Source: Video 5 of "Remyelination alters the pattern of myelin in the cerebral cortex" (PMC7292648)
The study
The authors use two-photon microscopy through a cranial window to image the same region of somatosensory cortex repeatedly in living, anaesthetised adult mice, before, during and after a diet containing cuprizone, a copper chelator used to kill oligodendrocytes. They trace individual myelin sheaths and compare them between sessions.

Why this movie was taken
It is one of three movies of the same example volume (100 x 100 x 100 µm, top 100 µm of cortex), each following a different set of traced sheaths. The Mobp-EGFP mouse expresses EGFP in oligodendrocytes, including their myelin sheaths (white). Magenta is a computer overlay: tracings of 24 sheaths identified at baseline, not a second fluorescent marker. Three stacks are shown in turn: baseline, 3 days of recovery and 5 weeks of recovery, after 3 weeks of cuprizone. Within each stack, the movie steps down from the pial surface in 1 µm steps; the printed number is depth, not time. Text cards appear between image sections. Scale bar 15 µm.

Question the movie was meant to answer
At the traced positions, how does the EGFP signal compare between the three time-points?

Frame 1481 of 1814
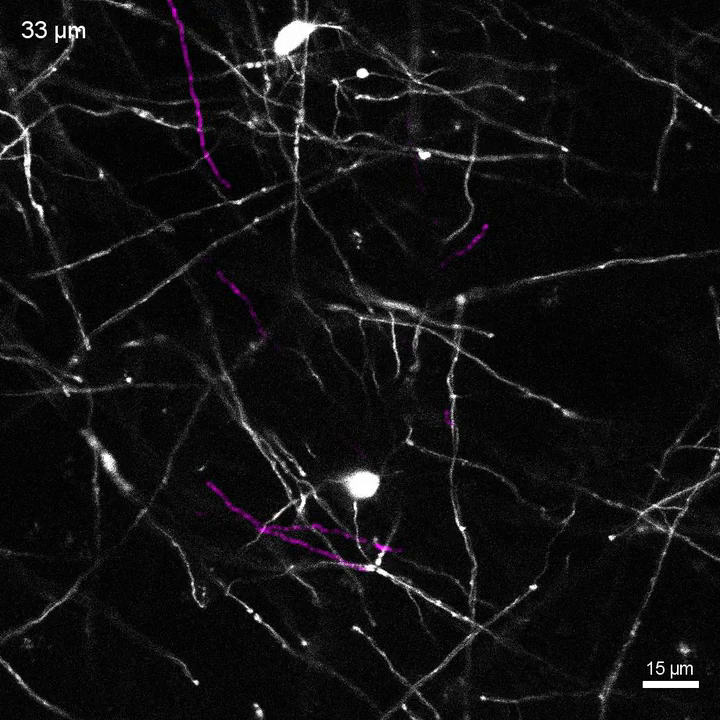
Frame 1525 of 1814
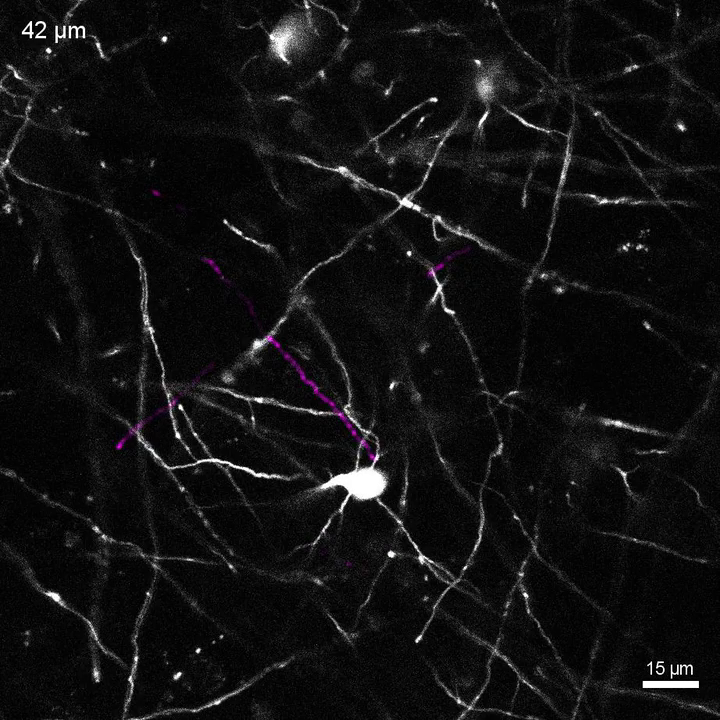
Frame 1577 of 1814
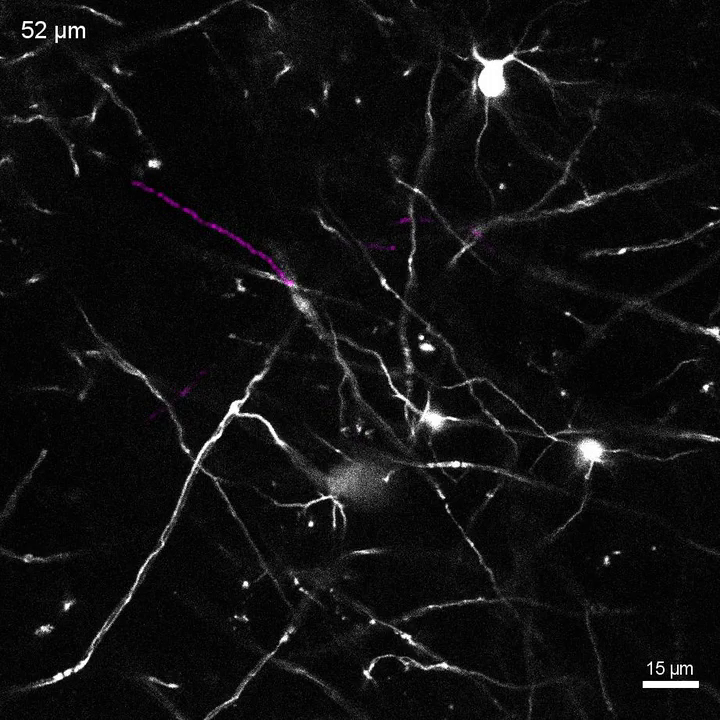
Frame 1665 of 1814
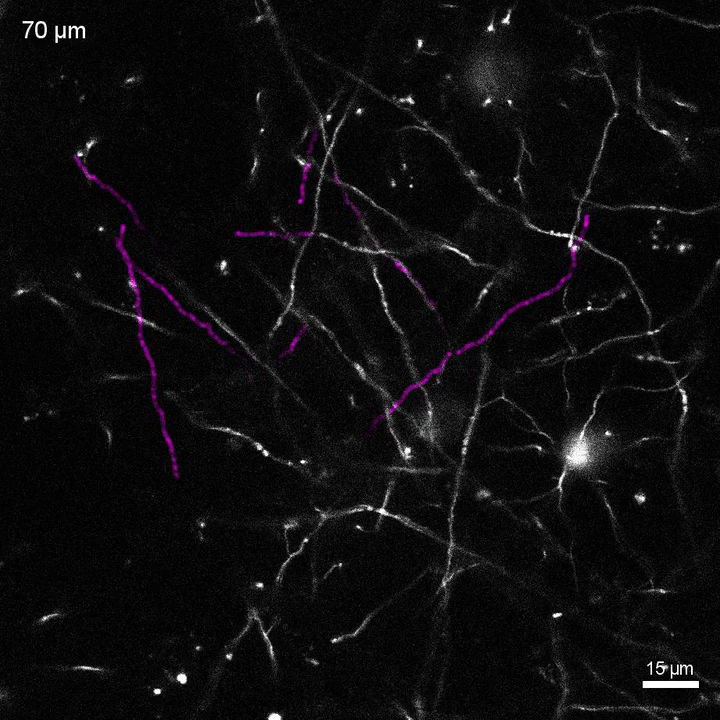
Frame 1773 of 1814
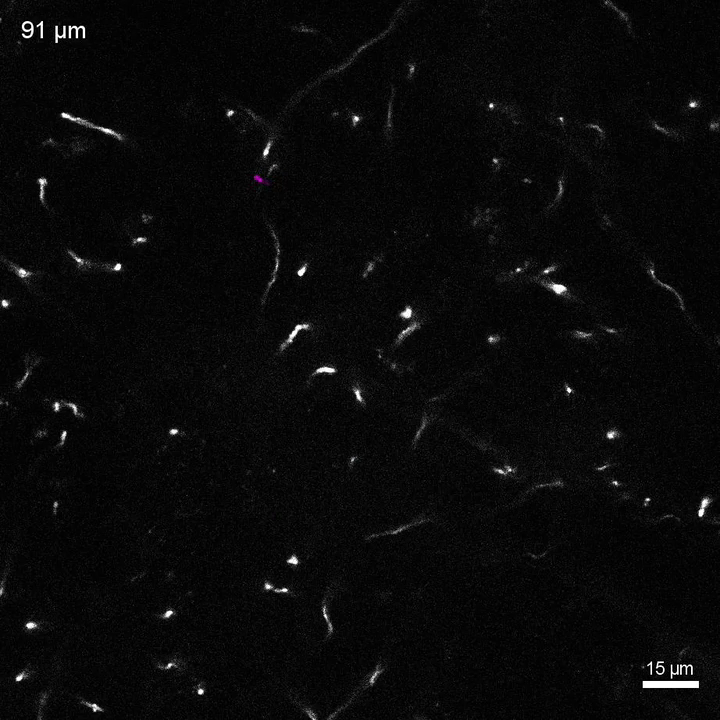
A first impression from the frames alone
EGFP begins where a lost sheath ended, as if myelin was placed on the next stretch or a process stopped at the old boundary. The traced path is bare, yet a bright untraced fibre starts almost at its end and runs on along nearly the same line. In the sampled baseline planes at 48-49 µm and the 3-day plane at 50 µm, no comparably bright continuation is obvious there. New myelin may have been placed on a neighbouring stretch of the same axon while the old stretch was left bare. The bright piece soon thins into a wavy branch toward a soma, so it may instead be an oligodendrocyte process that halts at the old sheath end. A lasting boundary mark, such as a former nodal or paranodal site, is a speculative explanation for either case.

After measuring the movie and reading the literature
Bright fibre passes the lost sheath's end
At one lost myelin sheath, a bright oligodendrocyte fibre seen five weeks into recovery seems to start where the sheath ended, but the full depth stack shows it passing about 3 µm above that point and coming from farther away, and a thinner process already reached the spot before treatment.

What cannot be tested comes first: this movie has no axon or node label and no session between 3 days and 5 weeks, and the volume could not be found in Videos 1 or 3. What follows concerns one sheath end.

The first reader saw a bright fibre begin where a lost, unreplaced sheath had ended, and suggested new myelin on the next stretch of axon or a process stopped at an old boundary. The fibre and the mostly bare tracing are real. The meeting point is not what one plane suggests.

Stepping through depth at 5 weeks, the fibre does not start at the tracing's end. It comes from about 42 µm on the bare side and passes over the end at about 49 µm, where the traced end lies near 52 µm. Closest approach is 2.9 µm, nearly all in depth, with about 33 µm of fibre upstream, typically 10 µm from the tracing. Correcting for registration measured on replaced sheaths brings the end to 1-2 µm, but the upstream stretch stays 6-8 µm away. The end gap therefore cannot settle the question; the separate course mostly does. Against this, tracing EGFP does rise in its last fifth, and registration varies across the field.

Nor was the site empty before. At baseline a thin process leaves this end toward a soma, with a faint remnant at 3 days, above shifted-path controls though with gaps and guided by hand. A soma lies within about 1 µm laterally and 2 µm in depth of the same place in 3 of 3 sessions. That suggests survival but does not prove it; the paper shows lingering somata that later vanish. The 5-week fibre can be followed to that soma and also to a new one, so its owner is unknown.

Across 37 usable ends, EGFP beyond the end at 5 weeks was 0.69 against 0.63 rotated and 0.61 shifted (p=0.09 and 0.05). The baseline control worked, but the 5-week probe also read 0.72 inside mostly bare tracings, so a weak boundary effect is neither shown nor excluded.

The source paper discusses positional landmarks with nodal staining. The nearest study opened found most nodes of restored sheaths displaced. Nothing new is established here: the example is best read as a near-crossing in depth. That a surviving oligodendrocyte reused its old process remains possible at this site, at about 8%.

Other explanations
(1) New myelin on the next stretch of the same axon, starting at the old boundary: about 5%. For: small xy gap, similar direction, group extension signal slightly above chance (0.69 vs 0.61-0.63; p 0.05-0.09). Against: upstream continuation off the tracing, branching, routes to somata. Untested: axon identity.
(2) A process halting at the old end, or a retained boundary mark: about 5%. For: the 3-day process remnant passes 0.8 µm from the end. Against: the bright 5-week fibre does not halt there. Untested: nodal proteins.
(3) The upstream stretch is the old sheath replaced and misregistered: about 8%. For: offsets vary across the field (22 px in x in one distant box). Against: the local offset is about 2 µm in xy and 1 µm in z, leaving 6-8 µm separation.
(4) Sub-case of the best explanation, the same surviving process grown brighter and displaced: about 12%. Against: the best rigid shift still leaves 4.2 µm median mismatch between baseline and 5-week paths, while the soma moved only about 1 µm laterally.

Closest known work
Nearest opened: PMC7525521. After single-oligodendrocyte ablation in mouse cortex, most isolated internodes are not restored and new patchy ones form, mostly on previously unmyelinated axons; only 16.0% (continuous) and 29.6% (isolated) of nodes of restored sheaths returned to the original site, which argues against a strong boundary rule. Differs in ablation method and in scoring restored sheaths. PMC7292648 (source, opened in passages): novel sheaths, similar node positions, persistent nodal landmarks; concerns replaced sheaths, not a bare sheath with a new neighbour. PMC8346564 (opened): cuprizone with labelled axons shows stretches losing and gaining myelin; has the axon label lacking here. PMC11335270 and PMC3676349 (abstracts only): surviving oligodendrocytes can contribute to remyelination; processes can regrow with an intact soma in vitro. Left as new: nothing established.

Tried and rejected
Unconstrained path tracing took shortcuts along other fibres at z 60+; replaced by waypoint-guided tracing with shifted controls. Point z-profiles picked neighbouring fibres. Finding the volume in Videos 1 and 3 failed: best correlations 0.20 and 0.21; in Video 1 again 0.22 and 0.18, and 0.43 at 3 days only, in an orientation the other sessions did not support. Segmentation gave 20 objects, not 24, some probably merged. The group probe at 5 weeks was too unspecific to decide. True EGFP end-to-end distances were not measured.

